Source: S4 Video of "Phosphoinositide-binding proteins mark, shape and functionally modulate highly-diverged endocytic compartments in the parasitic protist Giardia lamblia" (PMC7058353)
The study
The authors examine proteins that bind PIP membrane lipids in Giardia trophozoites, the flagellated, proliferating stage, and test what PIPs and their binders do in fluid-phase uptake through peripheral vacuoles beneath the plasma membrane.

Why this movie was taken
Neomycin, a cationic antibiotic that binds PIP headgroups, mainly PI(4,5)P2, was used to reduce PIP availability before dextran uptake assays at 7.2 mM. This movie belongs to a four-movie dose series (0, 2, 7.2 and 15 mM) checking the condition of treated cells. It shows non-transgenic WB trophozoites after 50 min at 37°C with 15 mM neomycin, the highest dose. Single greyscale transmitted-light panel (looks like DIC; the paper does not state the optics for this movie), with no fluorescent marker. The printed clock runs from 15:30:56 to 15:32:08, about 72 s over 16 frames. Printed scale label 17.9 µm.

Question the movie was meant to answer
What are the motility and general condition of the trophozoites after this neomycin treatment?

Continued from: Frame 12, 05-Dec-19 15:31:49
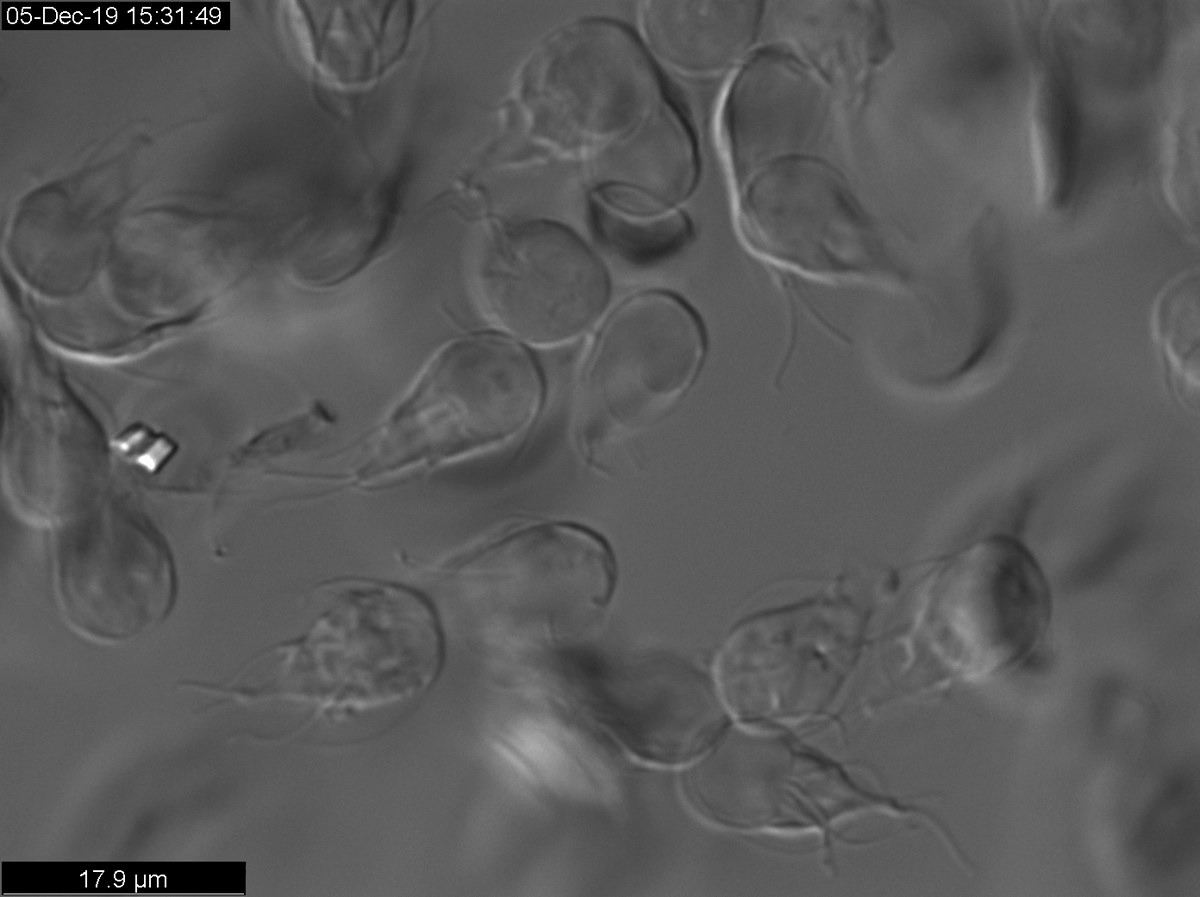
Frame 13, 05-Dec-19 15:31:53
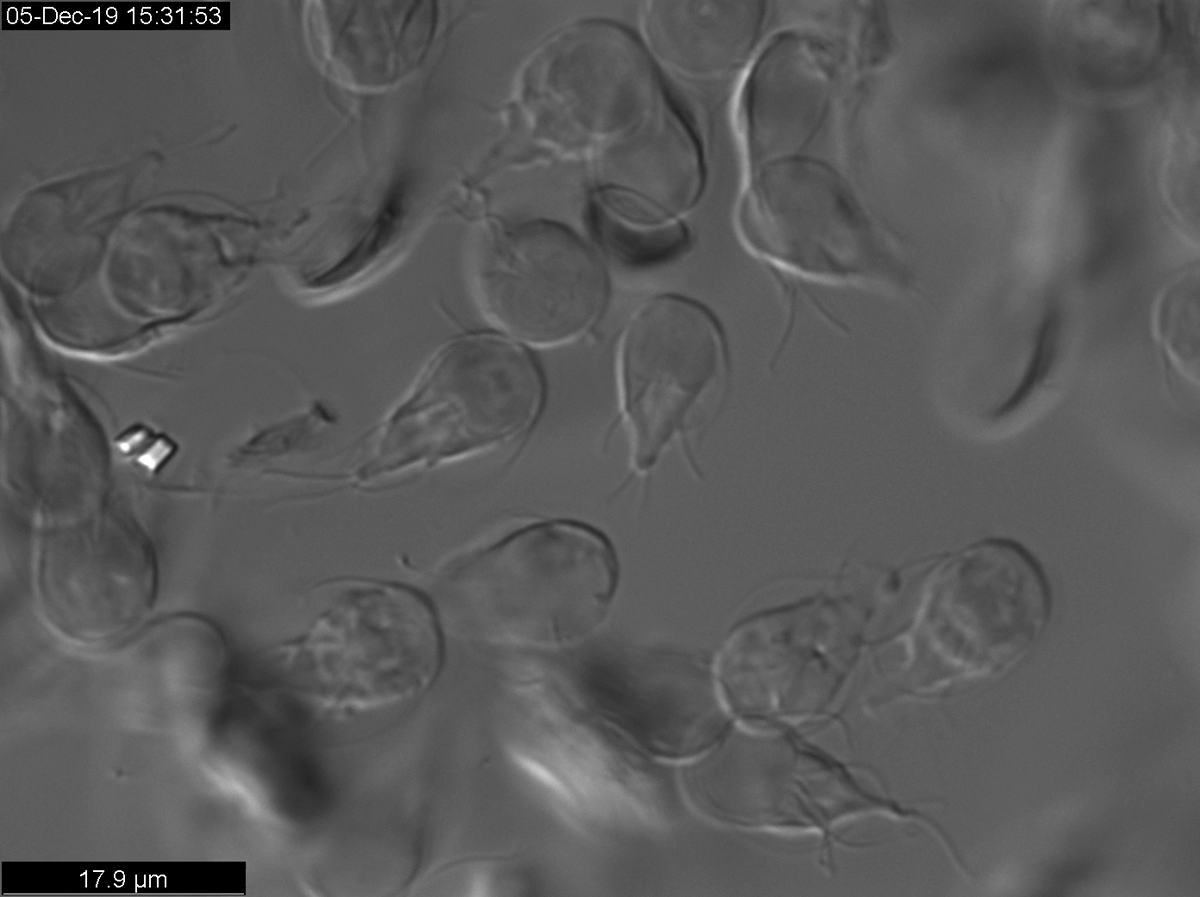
Loosely held trophozoites keep tilting and slipping while the newly settled cell stays put. The defocused cell that lay across that cell's front has gone by 31:53, uncovering the same broad face in the same place, its tail still toward the touching pair. On the far side of the larger round cell, a loose cell rolls from a broader face back to a thin curved edge, although a passing cell partly hid it at 31:49.

The small neighbour of the round cell comes away from it. Its front shifts about 1.5 µm, opening a gap between the two, while its tail swings roughly 4 µm and the body opens into a symmetrical teardrop with flagella on both sides. Whether its disc now grips is not resolved here. Uneven flagellar thrust remains the likeliest driver, with jostling possible.

A defocused cell arrives over the granular cell's tail, hiding its flagella, yet the granular body does not move; the touching pair also holds. The larger round cell does not enlarge, and no lysis is visible.

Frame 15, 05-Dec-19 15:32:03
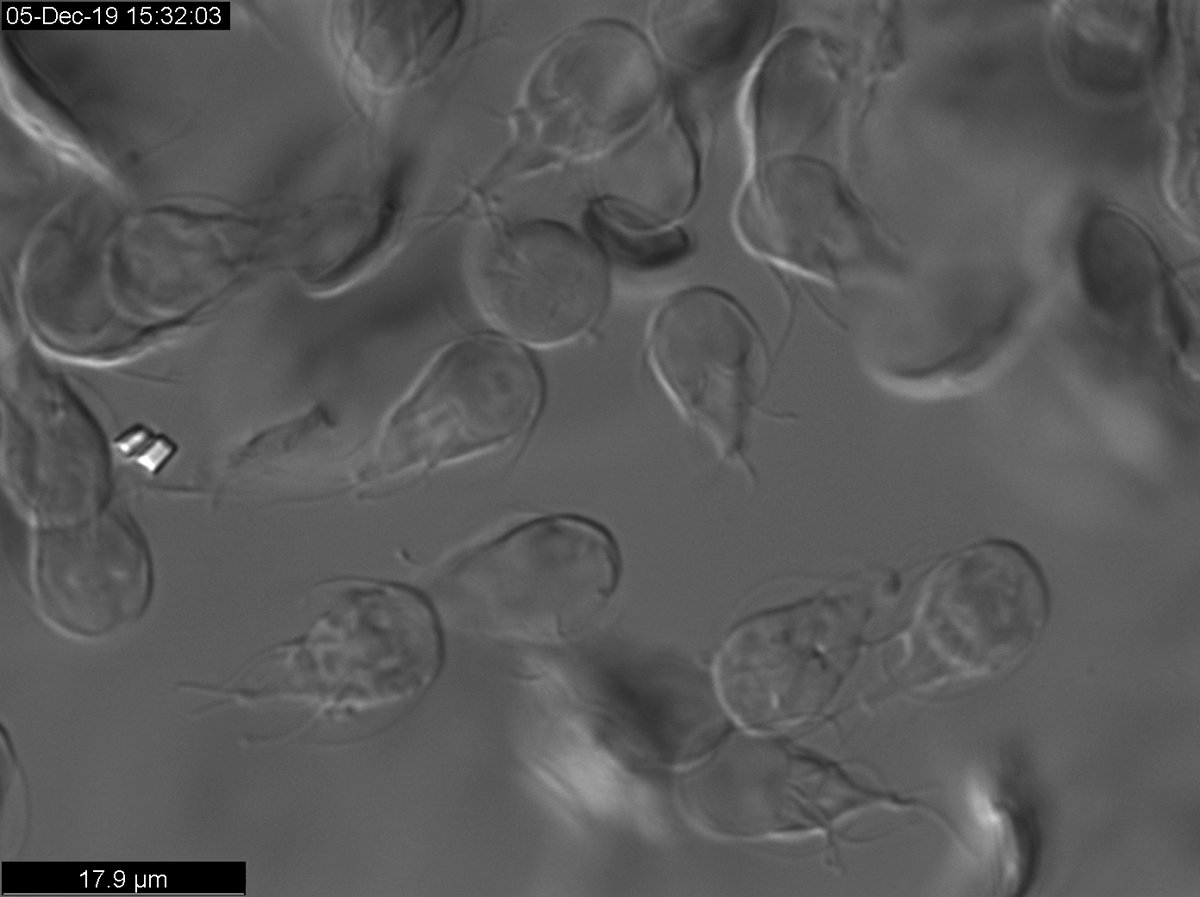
The small trophozoite beside the larger round cell keeps slipping away from it. Its front shifts by less than 1 µm until 31:58 while the tail softens in focus, then by 32:03 it slides about 1.5 µm farther. Its tail tip swings roughly 7 µm in all over the 10 s. A brief, slipping contact fits this better than firm disc attachment, with flagellar thrust the likely driver and jostling possible.

Free cells keep turning over quickly. The defocused cell over the granular cell leaves within 5 s, uncovering an intact tail and flagella on a body that has not moved. A tailed cell near the cells at the edge appears and goes. On the far side of the open space, a tilted cell drifts about 6 µm while its curved rim turns toward level, and another arrives edge-on, then exposes a broader face.

The touching pair, their tail-side neighbour and the pear-shaped cell touching the round one barely shift. The round cell does not enlarge, and no cell visibly lyses.

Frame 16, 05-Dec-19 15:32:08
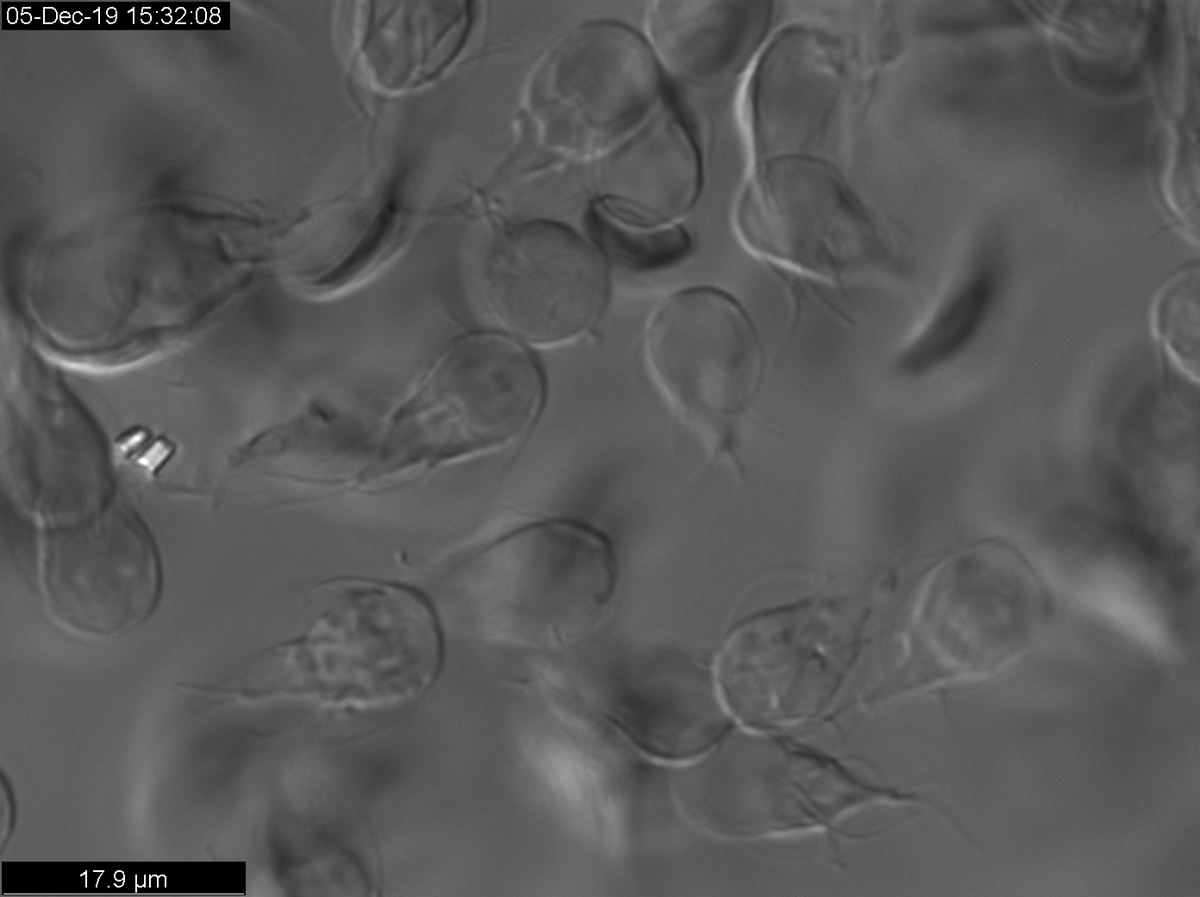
The free trophozoites are still changing places and tilting at the end of the record, while the held cells stay where they are. Across the open space, the tilted cell gives way within 5 s to a thin, edge-on profile about 3 µm away; it may have rolled, or left as a newcomer arrived. The oval cell beyond it has gone, and defocused cells have arrived beside the touching pair's tail-side neighbour and below the granular cell.

The small cell beside the larger round one keeps its front fixed to within about 0.2 µm while its tail shifts only about 1 µm and softens in focus, so its slipping has paused. The touching pair, the granular cell and the round cell hold place and size.

Over 72 s, therefore, most cells stay intact and polarized and many remain mobile, probably by flagellar beating, with no visible lysis or progressive swelling. That argues against gross collapse at 15 mM, but normal swimming speed, firm disc attachment and subtler toxicity cannot be judged from this movie alone and at this frame rate.

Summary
Giardia trophozoites swim with eight flagella, grip surfaces with a microtubule-based disc, and take up fluid through vacuoles too small to resolve here. Neomycin masks PIP headgroups, so this movie checks cell condition and not uptake. At 15:30:56, after 50 min in 15 mM drug, most cells still show a broad front, tapered tail and trailing flagella.

Two behaviours coexist. The granular cell, the larger round cell, the pear-shaped cell touching it and the upper cell of the touching pair hold position throughout, while loose cells exchange around them. The central flagellated cell slips tail-first and has left focus by 15:31:20. Across the open space, a cell that held still until 15:31:25 turns steadily in one sense by roughly 220°, travels, and by 15:31:44 settles at the tail side of the touching pair, where it stays, assuming it is one cell. A small teardrop cell tilts, pivots and, from 15:31:53, slips away from the round cell. The lower cell of the pair slides a few micrometres from 15:31:34. Such independent movement beside fixed neighbours points to flagellar thrust, with jostling or local flow possible. No cell visibly lyses or progressively swells.

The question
Partly answered. After 15 mM neomycin, most trophozoites look intact and polarized, and many move or turn independently. Intact shape is clearest at 15:30:56 and 15:31:53. Movement shows best in the cell that lets go and settles again (15:31:25 to 15:31:44) and in the small teardrop cell (15:31:20, 15:31:53, 15:32:03). Gross collapse or general paralysis is therefore unlikely.

The condition may still not be normal. In the untreated movie of the series, most cells lie broad face to the glass and nearly all hold their places for about a minute; here many are edge-on, overlapping or changing place. About three quarters of the cell-bearing field keeps its pattern from frame to frame without drug, against about two fifths at 2 and 7.2 mM and about one quarter at 15 mM. That would fit looser attachment, but each dose is a single field, and crowding, focus, contrast and time on the stage could contribute.

The frames, about 5 s apart, cannot measure beating, swimming speed or the share of motile cells. Cells that hold still could be attached, stuck or immobile. Membrane integrity was not tested, and changes during the earlier 50 min were not recorded.

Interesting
1. Cells hold contact with one another, as in the touching pair and, from 15:31:44 to 15:32:08, the neighbour at its tail side. Polycationic neomycin might bridge negatively charged surfaces, but untreated cells touch too, so crowding may suffice. Confidence is low. Compare contact duration across doses at matched density, with another polycation as control.

2. One cell apparently lets go, turns and settles again, while the small teardrop cell slips without settling firmly. Elsewhere, weakened beating hinders the start of disc attachment but not its upkeep (PMC3150270), so a cell that resettles probably has working flagella; the slipping cell may have a weak grip. Confidence is moderate for the movements, low for the cause. Test with wash-off assays, a fluorescent disc marker and imaging above 100 frames per second.

3. Condition may vary between cells. One stationary cell stays granular, another stays round, and a small spindle-shaped body, not discussed in my notes, stays fixed near the pear-shaped cell touching the round one. They could be stressed cells and a dead remnant, or reflect focus, tilt and a partly hidden tail. The untreated movie also has a small round granular body, so such forms need not come from the drug. Confidence is low. Test with a viability dye, z-stacks and drug washout followed by regrowth.

